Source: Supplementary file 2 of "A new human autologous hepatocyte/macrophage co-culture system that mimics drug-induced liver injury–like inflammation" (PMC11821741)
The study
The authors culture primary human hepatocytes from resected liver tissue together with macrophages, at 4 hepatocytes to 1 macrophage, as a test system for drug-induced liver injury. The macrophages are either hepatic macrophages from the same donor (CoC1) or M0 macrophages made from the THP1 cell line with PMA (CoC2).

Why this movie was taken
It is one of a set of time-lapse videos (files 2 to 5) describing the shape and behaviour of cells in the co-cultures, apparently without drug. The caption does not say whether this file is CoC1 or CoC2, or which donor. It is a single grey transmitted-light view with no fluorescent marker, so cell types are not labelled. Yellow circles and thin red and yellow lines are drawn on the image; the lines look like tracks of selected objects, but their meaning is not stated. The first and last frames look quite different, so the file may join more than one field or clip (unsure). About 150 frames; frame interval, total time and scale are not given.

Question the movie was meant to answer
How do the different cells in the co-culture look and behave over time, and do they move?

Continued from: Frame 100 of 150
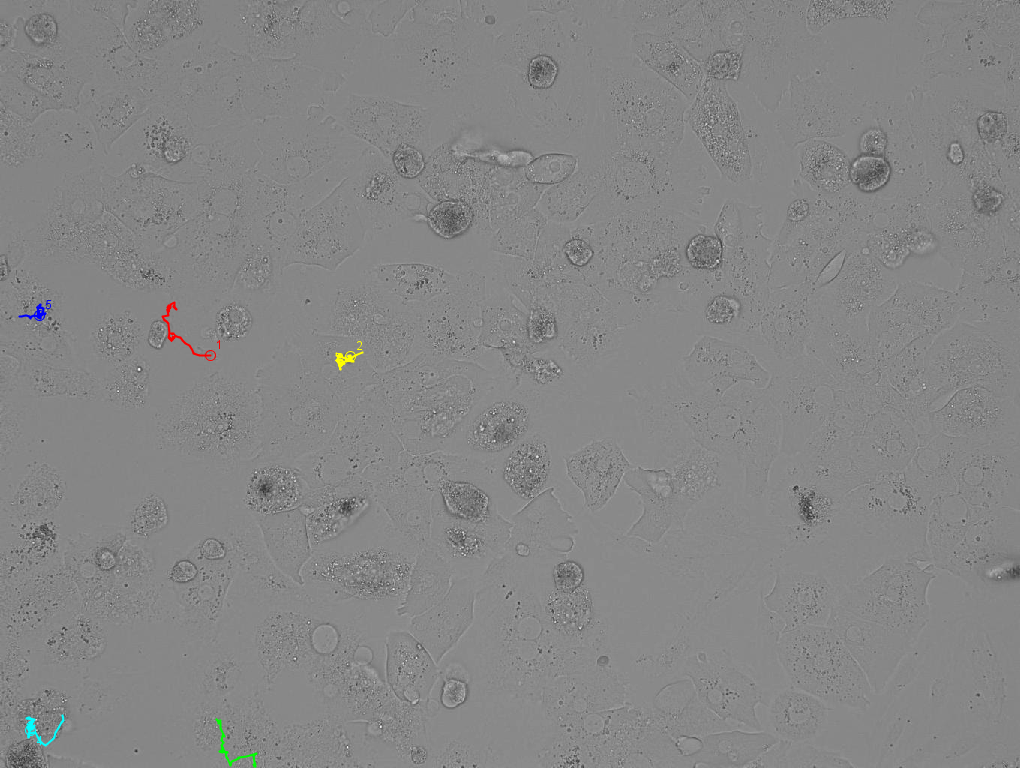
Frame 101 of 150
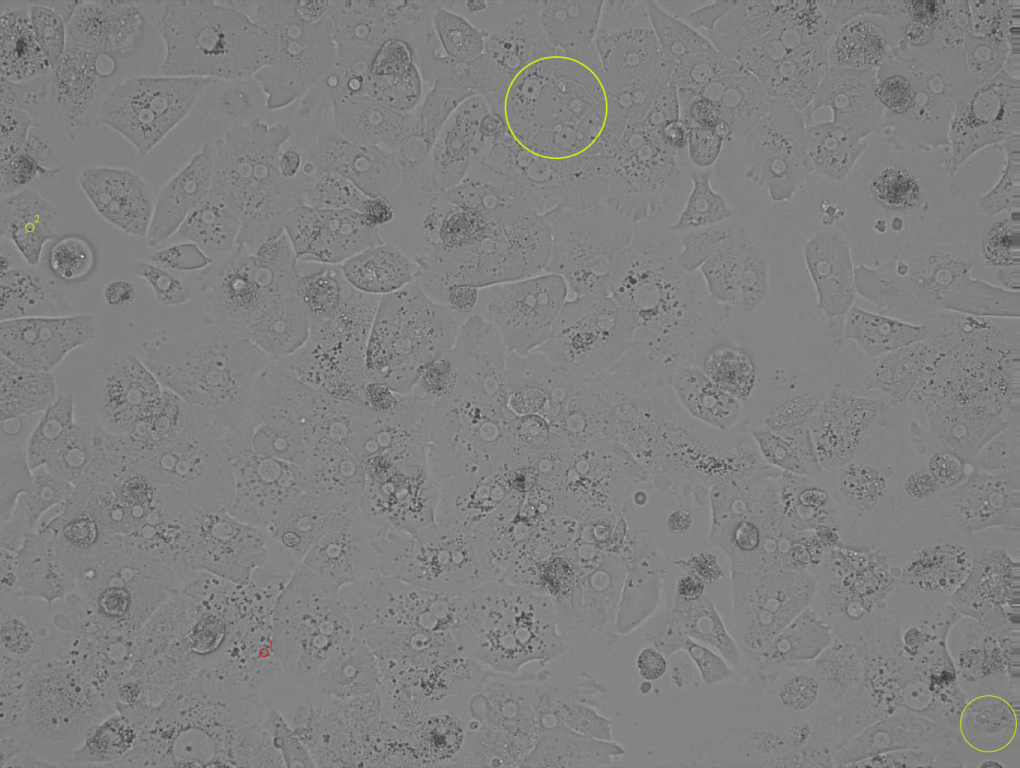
The movie has cut to a third co-culture field, so these differences are not a cell response, and whether the target from the gap was a crawling macrophage stays unresolved.

The hepatocytes here cover more of the dish, as broad, polygonal cells that often abut, and several carry two round nuclei, a normal feature of adult human hepatocytes. Many gather dark granules around the nucleus while leaving the outer cytoplasm clearer. Lysosomes, lipofuscin or lipid droplets collected near the microtubule-organising region would give this arrangement, and neighbours again differ widely in load.

Compact granular cells sit on or against the sheet, some at hepatocyte edges. They may be macrophages touching hepatocytes, or hepatocytes rounding up; contact alone does not show engulfment. Small globule clusters in the gaps are probably debris from dying cells.

Two small numbered targets lie within or over spread cells, and larger circles mark two other areas of the layer, whose purpose is unstated. No movement can be judged yet.

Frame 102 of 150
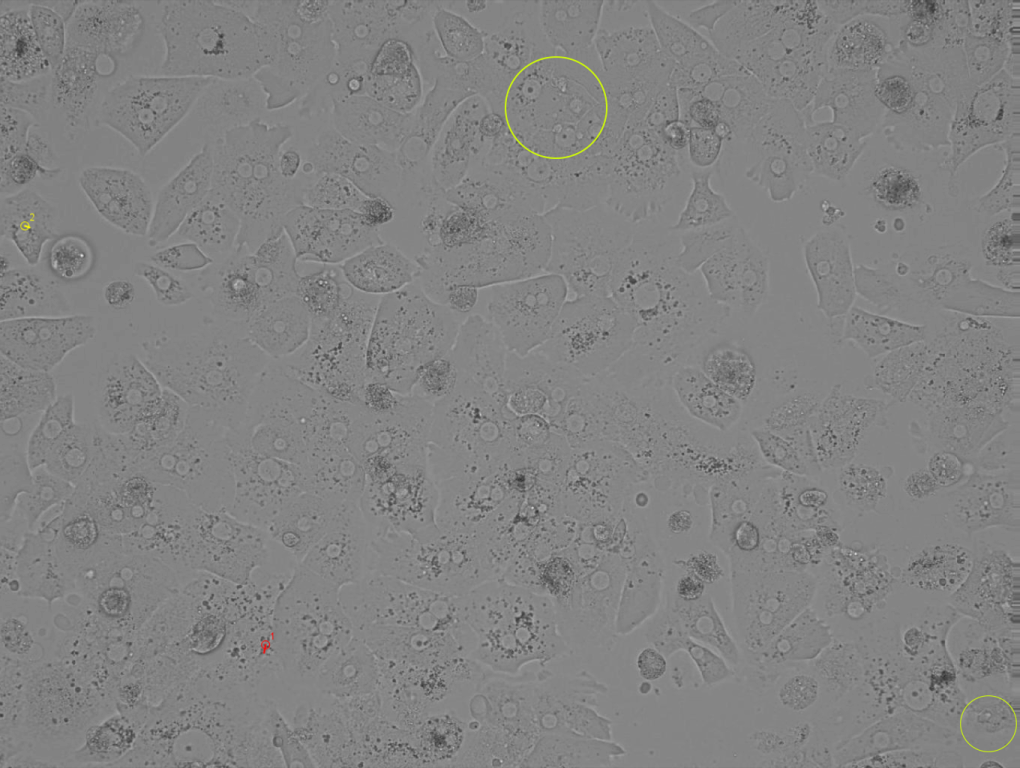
The hepatocytes hold their shapes and shared borders while two small marked targets shift. Over a spread cell rich in dark granules, target 1 moves about half a nuclear diameter alongside the cell border, while the compact granular cell lying over that hepatocyte stays put. Target 2 shifts a shorter way in a different direction within or over its own cell, so stage drift cannot explain both. They may be small cells or processes moving on the sheet, or large granules carried inside it; one step cannot separate active movement from random jostling or tracking error.

The compact granular cells show no clear crawling, and nothing is visibly engulfed, so their identity as macrophages or rounded hepatocytes stays open. The small pale bodies inside the two larger circles barely change in this single step.

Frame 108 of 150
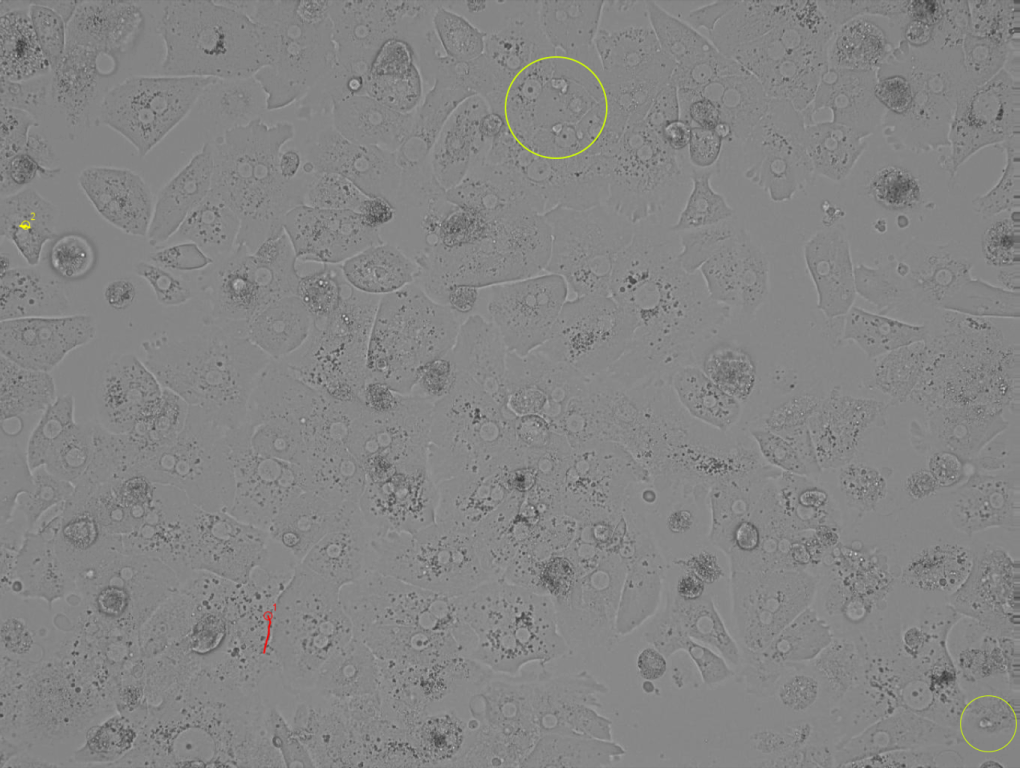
Target 1 now makes a sustained, one-way run along the border of the granule-rich hepatocyte. After barely advancing at first, it moves in similar steps almost straight along the border and covers about two nuclear diameters. The overlying compact cell and neighbouring nuclei stay put. Such persistence favours active movement over random jostling: a small cell or process creeping along the groove between neighbours, or an organelle hauled along a microtubule. Target 2 only moves out and back, making little net progress.

The larger circles appear to mark small, lively cells. In the upper one, two irregular bodies on the thin hepatocyte layer grow brighter and larger in place, as cells or ruffles pushing up from the sheet would, though a slight focus change may contribute. In the lower one, a faint body near the edge of a hepatocyte shifts position and becomes a distinct, two-lobed shape. Moving and changing outline together suggest an amoeboid cell rather than a vacuole or bleb.

The hepatocytes remain anchored, and their thin arched margins around the gaps hold.

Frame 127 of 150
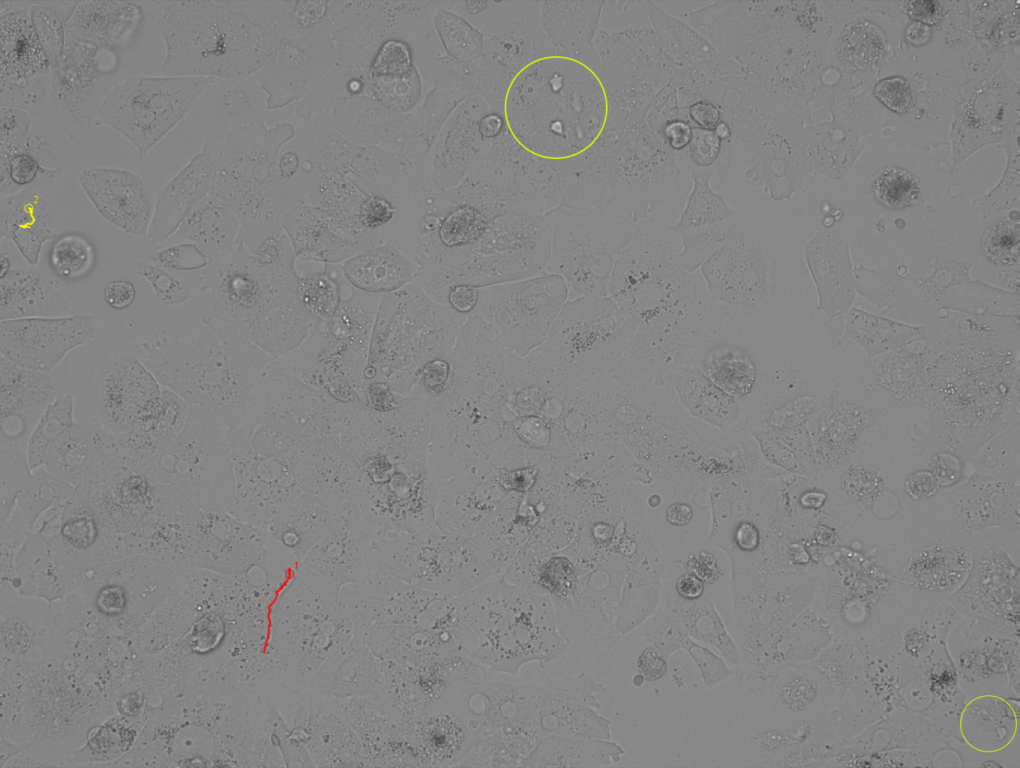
In the lower circle, a small cell crawls off the hepatocyte sheet. It shifts along the hepatocyte's edge as an elongated, lobed body, then within about two frames moves roughly one nuclear diameter onto bare dish, where it turns faint, rounds up and changes outline again. Its body is about as wide as a hepatocyte nucleus, it moves as a unit and its shape keeps changing, so this is amoeboid migration by a small non-hepatocyte. It could be a small macrophage, but a lymphocyte or another liver cell would also fit.

Target 1 keeps travelling along the border but less evenly: it advances quickly, slows, advances again, then hovers with a slight step back. Its path bends with the border and now spans about six nuclear diameters. Such close following of the edge fits a small cell guided by the groove between neighbours better than an organelle. Target 2 breaks from its jitter, moves about a nuclear diameter, then slows.

In the upper circle, two bodies first spread irregularly, then become compact, bright and angular without leaving their places, as small cells or ruffles changing shape would. A rising focal plane, which also fades hepatocyte borders, contributes. The hepatocytes stay anchored.

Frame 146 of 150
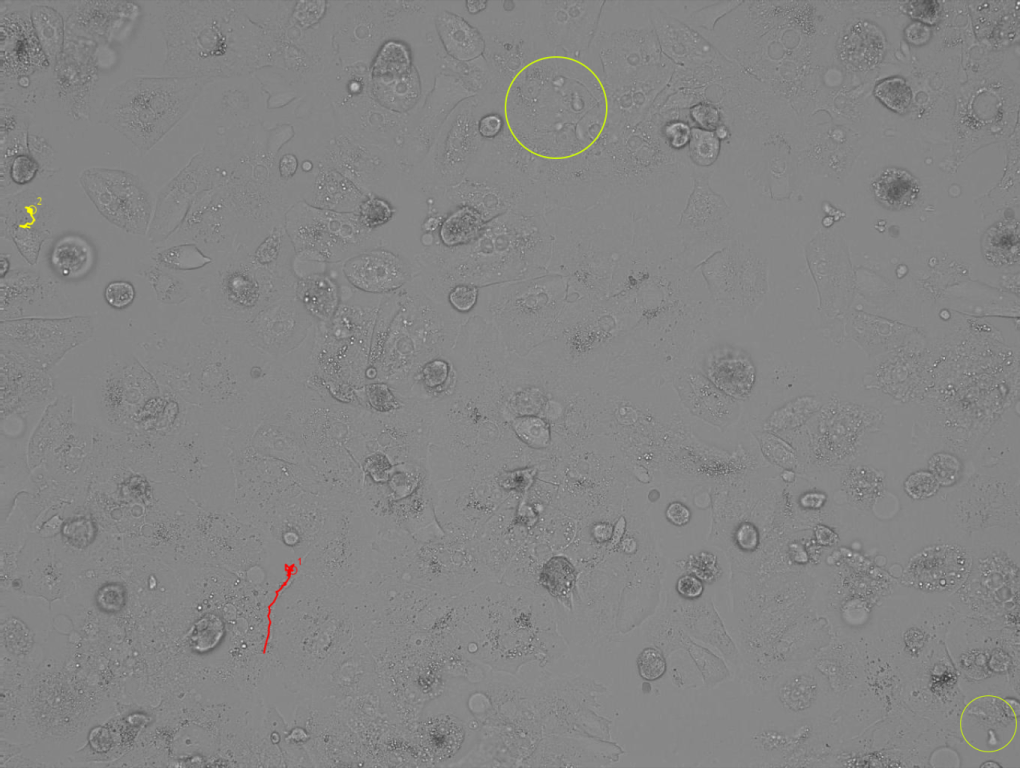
The small cell in the lower circle stays on bare dish and keeps crawling and reshaping. It trails a thin tail back toward the hepatocyte it left, moves about a nuclear diameter along the sheet's edge, contracts to a compact body and then stretches out again. A rounded front with a thin trailing tail is the usual form of an amoeboid cell, with actin-driven protrusion ahead and myosin-driven retraction behind.

Target 1 has stopped travelling and is confined. It shuffles back and forth and sideways within less than a nuclear diameter, short of a small round body that it does not visibly reach. Target 2 also hovers around the end of its earlier run. A small cell that has paused to probe, or cargo that has left its motor, would behave this way, so the carrier remains unidentified.

The two angular bodies in the upper circle hold their shape at first, then shrink and fade in place. They could be small cells flattening onto or slipping beneath the hepatocytes, or ruffles collapsing; focal drift may add to the fading.

Most hepatocytes stay anchored; their fading borders and granules fit the continuing focal drift rather than retraction or lipid loss.

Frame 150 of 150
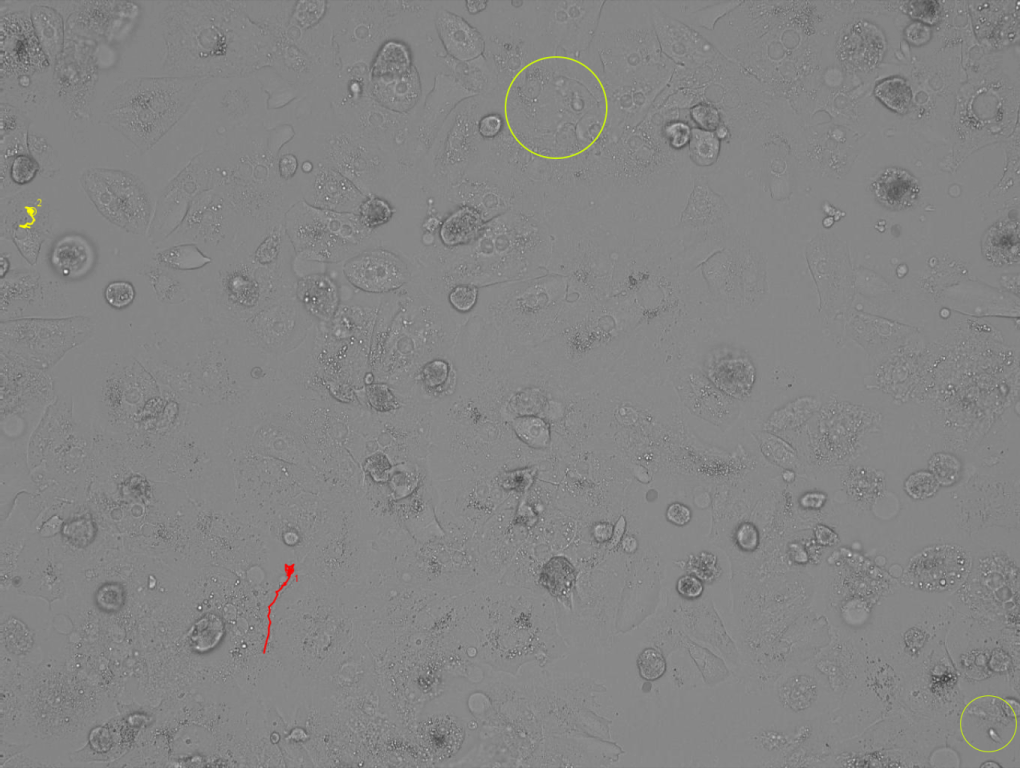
The hepatocyte sheet ends in a holding state, while small cells on it are still changing shape. In the lower circle, the crawling cell shortens into a comet-like form, with a bright, narrow body and a thin, fainter extension. In the upper circle, the two angular bodies have almost vanished, while a teardrop-shaped body beside them persists. Flattening of small cells or collapse of ruffles would explain the loss, although focus limits this reading.

Targets 1 and 2 only jitter at the ends of their earlier paths, so neither resumes a directed run. A small ring-like body near the middle of the sheet narrows and settles against a compact cell. It had lain apart from that cell when the field began, so it is a separate body that drifted or crawled there, not a bleb being drawn back; no engulfment is seen.

Across the three fields, hepatocytes mostly hold position, while small bodies and at least one small cell with a visible outline move over and between them. Without a lineage marker, this motility cannot be assigned to macrophages, and engulfment is not established.

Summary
Human hepatocytes, the drug-metabolising cells, share a dish with macrophages, which can clear debris and release cytokines. The file joins three fields (frames 1–50, 51–100 and 101–150) with no stated frame interval, so only order within each field can be given. In all three, broad hepatocytes, often with one or two round nuclei, mostly stay anchored in patchy sheets while compact granular cells sit on or beside them.

In the first field, the circled cell keeps reshaping its pale lobe without travelling, and globules around a rounded cell stay where they were. In the second, small bodies move among the hepatocytes: one runs toward a nucleus and then hovers (frames 51–81), while another changes shape in a gap, follows a granular cell's flank and then leaves across bare dish (frames 54–100). In the third, a small cell crawls off a hepatocyte's edge onto bare dish (about frames 119–122) and stays motile to the end, and a tracked target follows a cell border until about frame 124 and then stays confined. Focus drifts one way in each field, so fading borders and granules that turn bright are not cell responses.

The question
The movie answers the question partly. Probable hepatocytes are flat, polygonal, granule-bearing cells that hold position (frames 1, 51 and 101 onward). Compact granular cells remodel their edges but rarely change place (frames 1–50). The cells that move are small, about as wide as a hepatocyte nucleus, and keep changing shape. The clearest is the one in the third field with a body, a tail and a crossing onto bare dish (frames 101–150); the bare-dish run in the second field (frames 90–100) is probably the same kind of behaviour. A closer view from the same study shows a marker following a small, thin, spindle-shaped cell, which supports reading these tracks as cells rather than organelles. Their type is not shown. They may be macrophages, but small, highly motile cells that move along cell borders and beneath hepatocytes are also described in rat liver cultures, where they resemble telocytes and share features with macrophages [PMC13511627]. Engulfment is not established, and the clips cannot tell CoC1 from CoC2.

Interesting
First, a small amoeboid cell leaves a hepatocyte and crawls on bare dish with a trailing tail (frames 119–146). I am fairly sure of the crawling and unsure of the cell type. Labelling the macrophages before mixing, or staining afterwards for CD68, CD45 and CD34, would identify it.

Second, target 1 in the third field follows a cell border for about six nuclear diameters and then stalls (frames 101–150). It is probably a small cell guided by the groove between neighbours, though organelle transport is not excluded. A membrane dye with confocal depth imaging would show whether it lies inside, above or beneath the hepatocytes, and actin or microtubule inhibitors would separate crawling from transport.

Third, an elongated, granule-packed cell in the second field shortens within about five frames (76–81) and stays compact to frame 100. Adhesion loss with actomyosin contraction, perhaps from stress, could explain this. The shape change is fairly certain, the cause is not. A hepatocyte marker, a viability dye and myosin or ROCK inhibition would test it.

